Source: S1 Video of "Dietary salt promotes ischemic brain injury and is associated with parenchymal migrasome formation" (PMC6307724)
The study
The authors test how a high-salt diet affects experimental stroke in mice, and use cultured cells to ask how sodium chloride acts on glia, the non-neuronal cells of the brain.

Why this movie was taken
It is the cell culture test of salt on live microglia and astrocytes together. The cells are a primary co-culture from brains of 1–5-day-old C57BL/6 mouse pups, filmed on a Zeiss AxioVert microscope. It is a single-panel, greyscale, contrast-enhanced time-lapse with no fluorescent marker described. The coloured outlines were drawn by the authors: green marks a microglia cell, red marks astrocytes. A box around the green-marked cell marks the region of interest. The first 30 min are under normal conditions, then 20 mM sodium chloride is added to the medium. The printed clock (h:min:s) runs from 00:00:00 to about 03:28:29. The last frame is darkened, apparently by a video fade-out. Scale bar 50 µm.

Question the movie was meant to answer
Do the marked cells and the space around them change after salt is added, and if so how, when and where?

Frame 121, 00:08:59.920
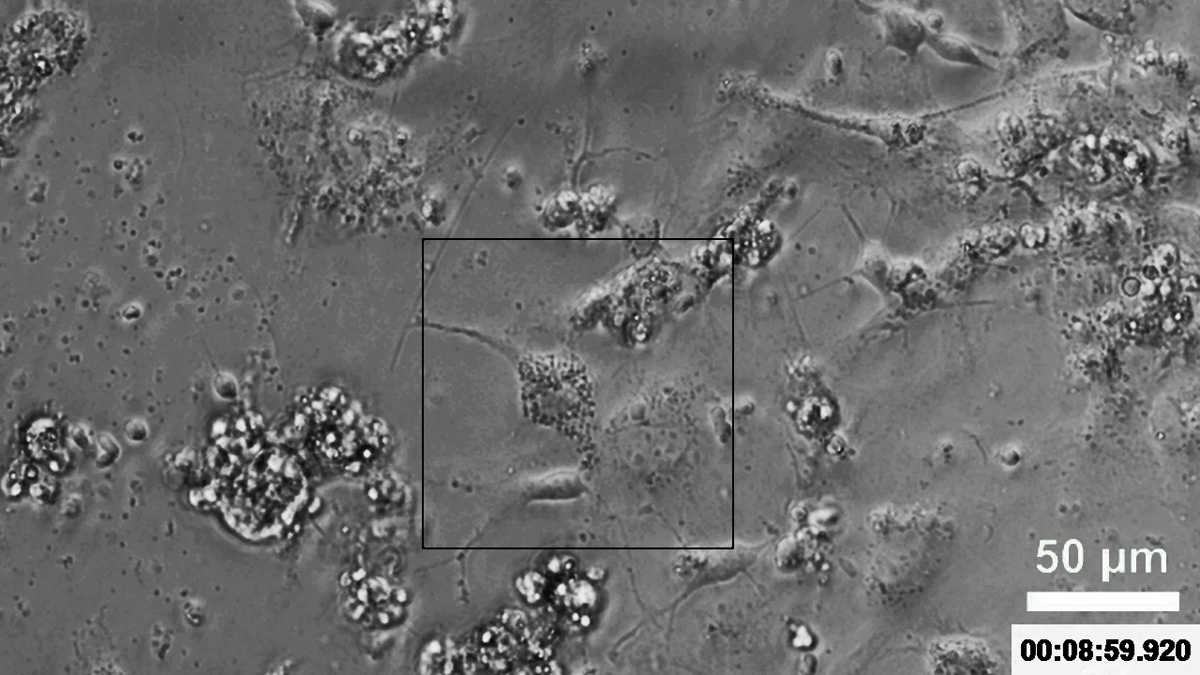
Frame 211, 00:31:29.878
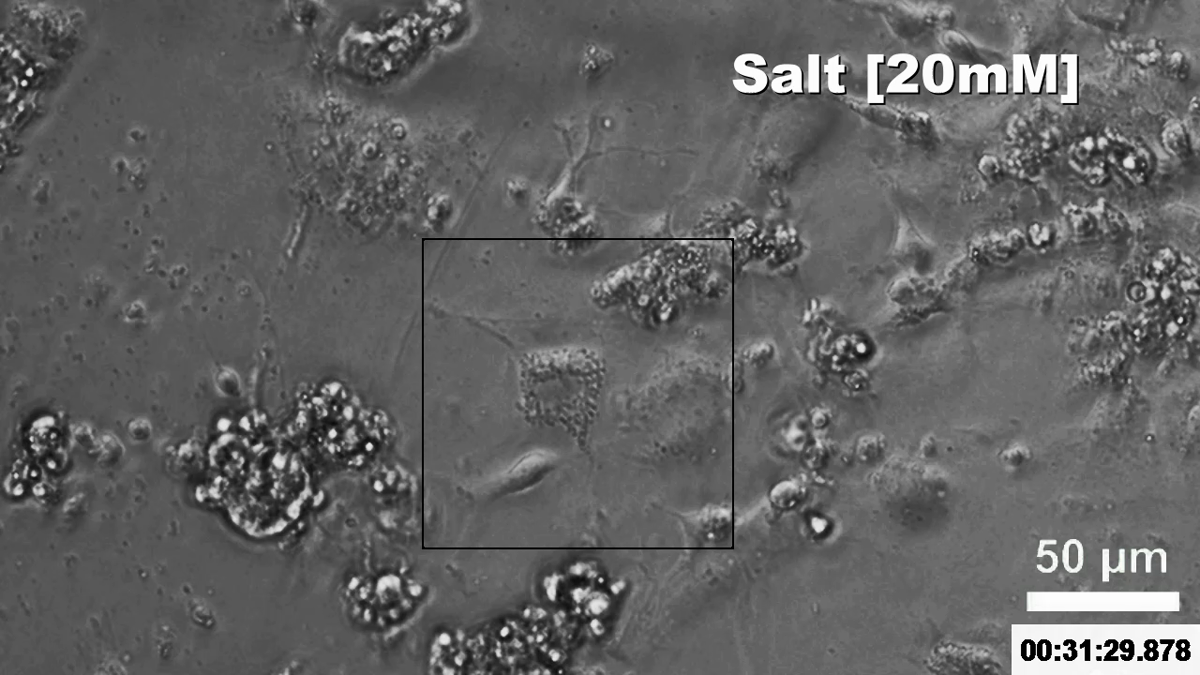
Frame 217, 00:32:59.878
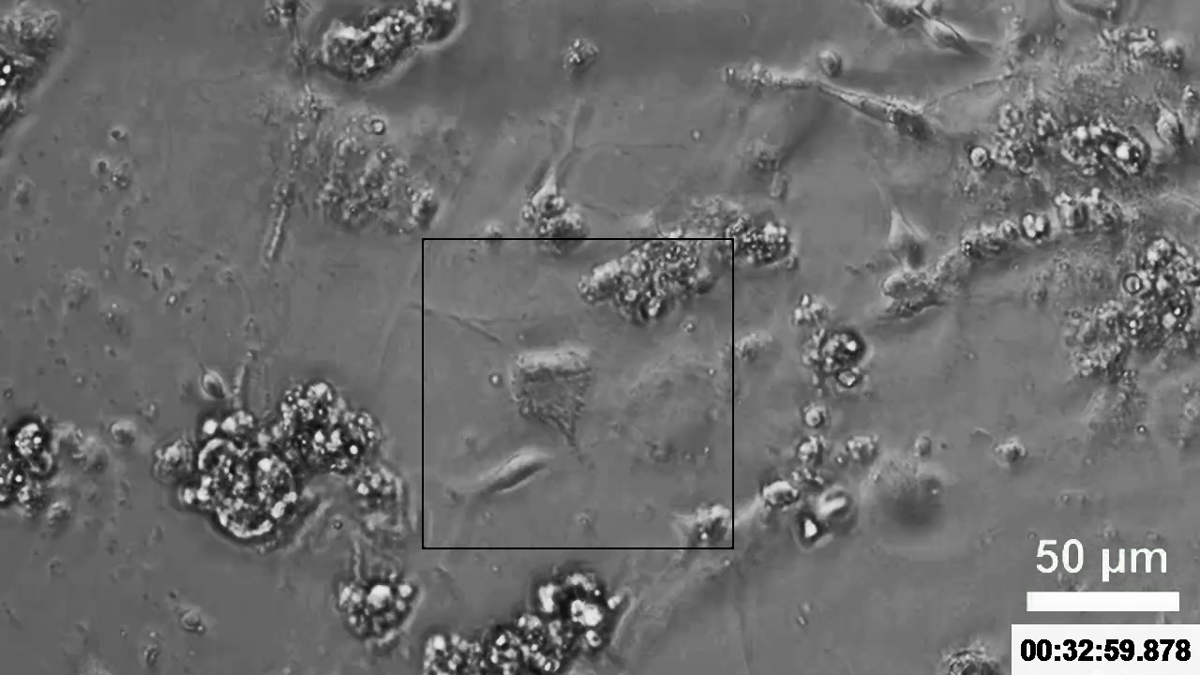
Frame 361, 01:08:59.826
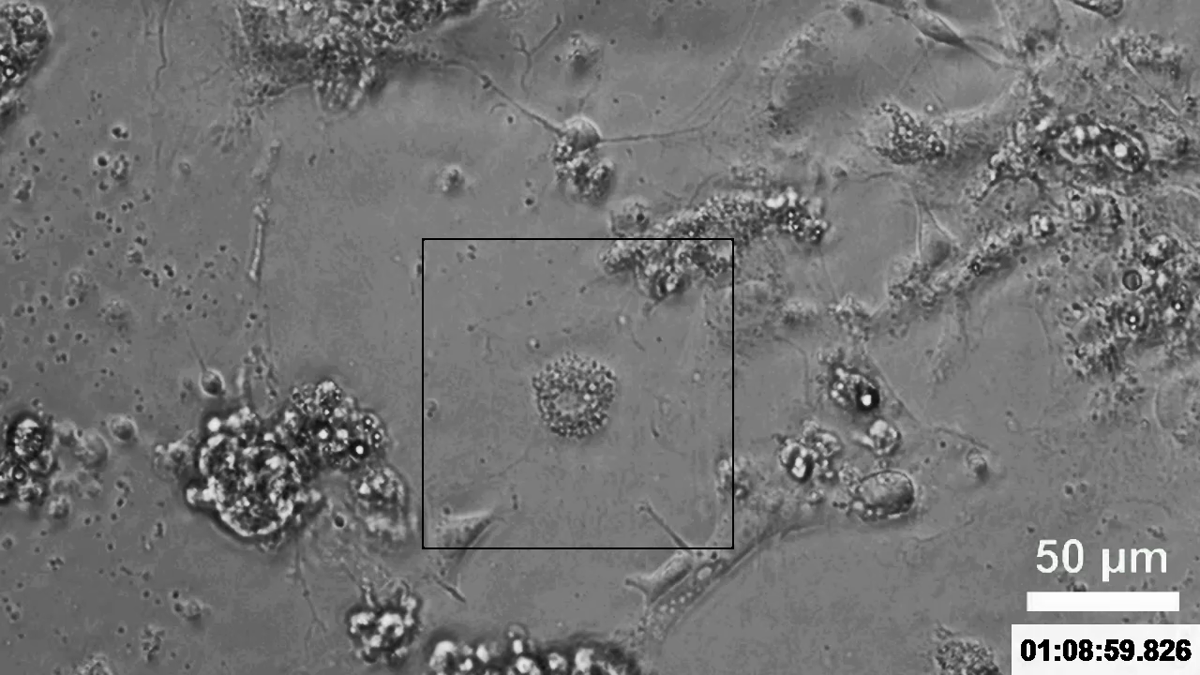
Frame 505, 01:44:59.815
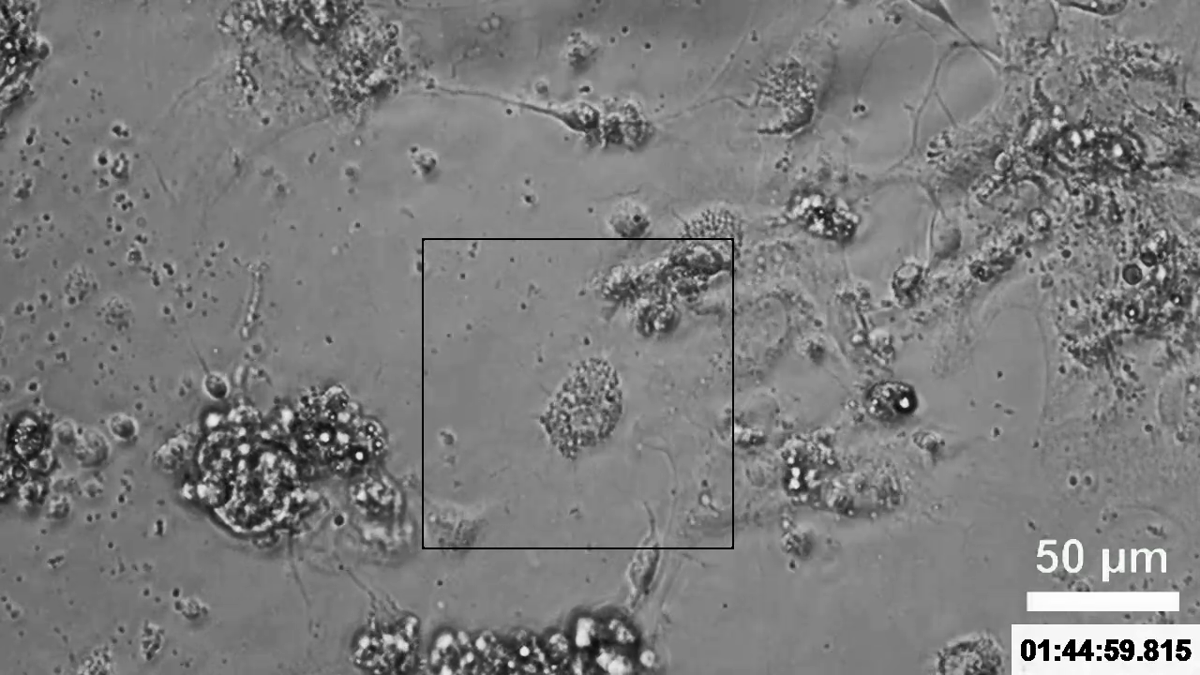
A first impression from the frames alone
Both neighbours touch the microglia at about 42 min and then withdraw within minutes: possible contact-triggered repulsion. Seen: at 42 min (frame 255) the lower astrocyte has stretched up to the microglia, and a fine bridge appears to run from the microglia's right margin to the flat granular cell. By 49 min (frame 287) the astrocyte is a short stump about 25 µm away and the right-hand cell has pulled back, leaving bare substrate. Known: many motile cells retract after touching another cell (contact inhibition of locomotion, ephrin/Eph or semaphorin signalling). Inference: the gap that suggests a salt effect may be a local response to microglial contact, possibly sensitised by salt. The notes treat the two releases as separate adhesion failures.

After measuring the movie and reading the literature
Neighbour cells let go of a microglia
About ten minutes after salt was added, two cells lying against one marked microglia pulled away within minutes of each other, but both had been touching it or lying within a few micrometres from the start and other cells pulled in without touching it, so one film cannot show that contact drove them off.

No test of cause is possible here: one film, one marked microglia, no salt-free or mannitol control, no cell markers. What follows is description plus inference.

The event is real. At about 42 min, some 10 min after salt, the astrocyte below the microglia reaches up to it and a thin strand joins the microglia to a flat granular cell on its right. One image later, 1.5 min on, the flat cell has let go. The astrocyte holds until about 46.5 min and is 17-19 µm away by 48-49.5 min. Stage and focus are steady.

That contact provoked the withdrawal is not shown. Neither contact was simply new. In the opening images the astrocyte already abuts the microglia's tail and the flat cell lies within about 2 µm. The astrocyte separated before salt, returned, touched for about six minutes and left again. So only one of the two offers a renewed contact followed by withdrawal.

The shape of release suggests contraction against a failing hold. The flat cell lifts along its lower border as well as the contact side and leaves a remnant on the microglia; the astrocyte narrows while its tip still holds; the microglia loses its own left tail in the same minutes. These signs do not exclude repulsion, since contact inhibition itself builds and releases tension.

Other cells give a mixed answer. A flat cell about 80 µm away drew in its border before salt, though it borders a clump of unidentified cells, and an elongated cell at upper right rounded at 46.5-55.5 min. But in the 40-55 min window only 1 of 4 non-contacting cells retracted, against 2 of 2 contacting ones (p = 0.2). The upper marked astrocyte kept its processes and the lower-right one sprouted. Shrinkage was therefore not field-wide at that time, and local influence of the microglia remains open.

The authors' caption says astrocytes start to shrink after salt, 'maybe due to osmotic stress'; Fig 5A skips the release. Rounding with retraction fibres after partial adhesion loss is known. Contact repulsion by a macrophage-lineage cell is known for osteoclasts and osteoblasts.

I put contact-independent contraction and de-adhesion at about 50%, mechanical pulling at 20% and contact repulsion at 20%. Counting contacts in many fields, with and without salt and mannitol, would decide.

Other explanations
Contact-triggered repulsion (contact inhibition, Eph or semaphorin), about 20%. For: 2/2 contacting against 1/4 non-contacting cells retract in the window; the astrocyte re-contacted at about 40.5 min and left after 6-7.5 min; the same pair had touched and separated before salt; delays of minutes are normal (optogenetic plexin 2.5 min); contact inhibition itself builds and releases tension, so signs of tension do not exclude it. Against: long earlier contact, no repolarised protrusion seen, whole-border lifting, withdrawal also occurs away from this microglia. A small bright body lay against the microglia from about 153 min to the end, but it may be debris and counts little.

Mechanical coupling, with the microglia's shape change (flattened, then compact, 42-50 min) pulling on neighbours and tearing links, about 20%. For: strand, remnant, loss of the microglia's own tail in the same minutes, and it also fits 2/2 against 1/4. Against: no force readout; the microglia's body barely moved.

Strand is another cell's fibre or a focus effect, about 5%. For: single-plane image, thin fibres come and go. Against: it joins the two margins at 42 min, vanishes with the flat cell, focus stable.

About 5% left for causes not listed.

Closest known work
Nearest opened: PMC10165398. Partial loss of adhesion makes interphase HeLa cells round over about 15 min by ROCK-dependent contraction, leaving retraction fibres. Same look and time scale; different cells and trigger (Accutase). What is left as new is only a two-cell anecdote beside a microglia.
PMC6307724 (source, opened): astrocyte shrinkage after salt; does not describe these releases.
PMC5482063 (opened): contact with an osteoclast (macrophage lineage) makes osteoblasts retract through Sema4D/Plexin-B1, scored within 30 min; nearest precedent for the proposed repulsion, with counts and knockouts this movie lacks.
PMC5988567 (opened): neural crest contact inhibition, substrate adhesions lost at the contact and tension built; similar pulling apart, but after collisions.
PMC4398973 (opened): fly hemocyte collisions with tension build-up and recoil; both partners recoil, faster.
PMC11487088 (opened): zebrafish microglia-astrocyte contacts are under tension and recoil when cut; supports the mechanical rival.
PMC9028504 (opened): astrocyte branches avoid one another; no microglia-triggered retraction in the passages read.
PMC6589087 and PMC5550979 (abstracts only): heterotypic Eph-dependent repulsion in other cells.
My searches found no paper showing microglia contact-repelling astrocytes under salt.

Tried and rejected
My earlier draft called the shrinkage field-wide. Scoring other cells went against that: 3 of 4 non-contacting cells did not retract at 40-55 min, so the claim was narrowed and its probability lowered.
Regional frame-difference activity: it peaks in the window for the flat cell and microglia, but phase halos and stage shifts dominate other peaks and the lower-astrocyte box misses the slow withdrawal; not used as a retraction count.
Kymographs find the visible cases: a step for the flat cell, a curved withdrawal for the astrocyte, a slow one for the pre-salt comparison cell.
Process loss in the first 30 min was not used as proof, because focus drifted; the upper astrocyte's faded processes reappear later, which shows the danger.
A rate of retraction after contact versus random times could not be estimated from so few cells.

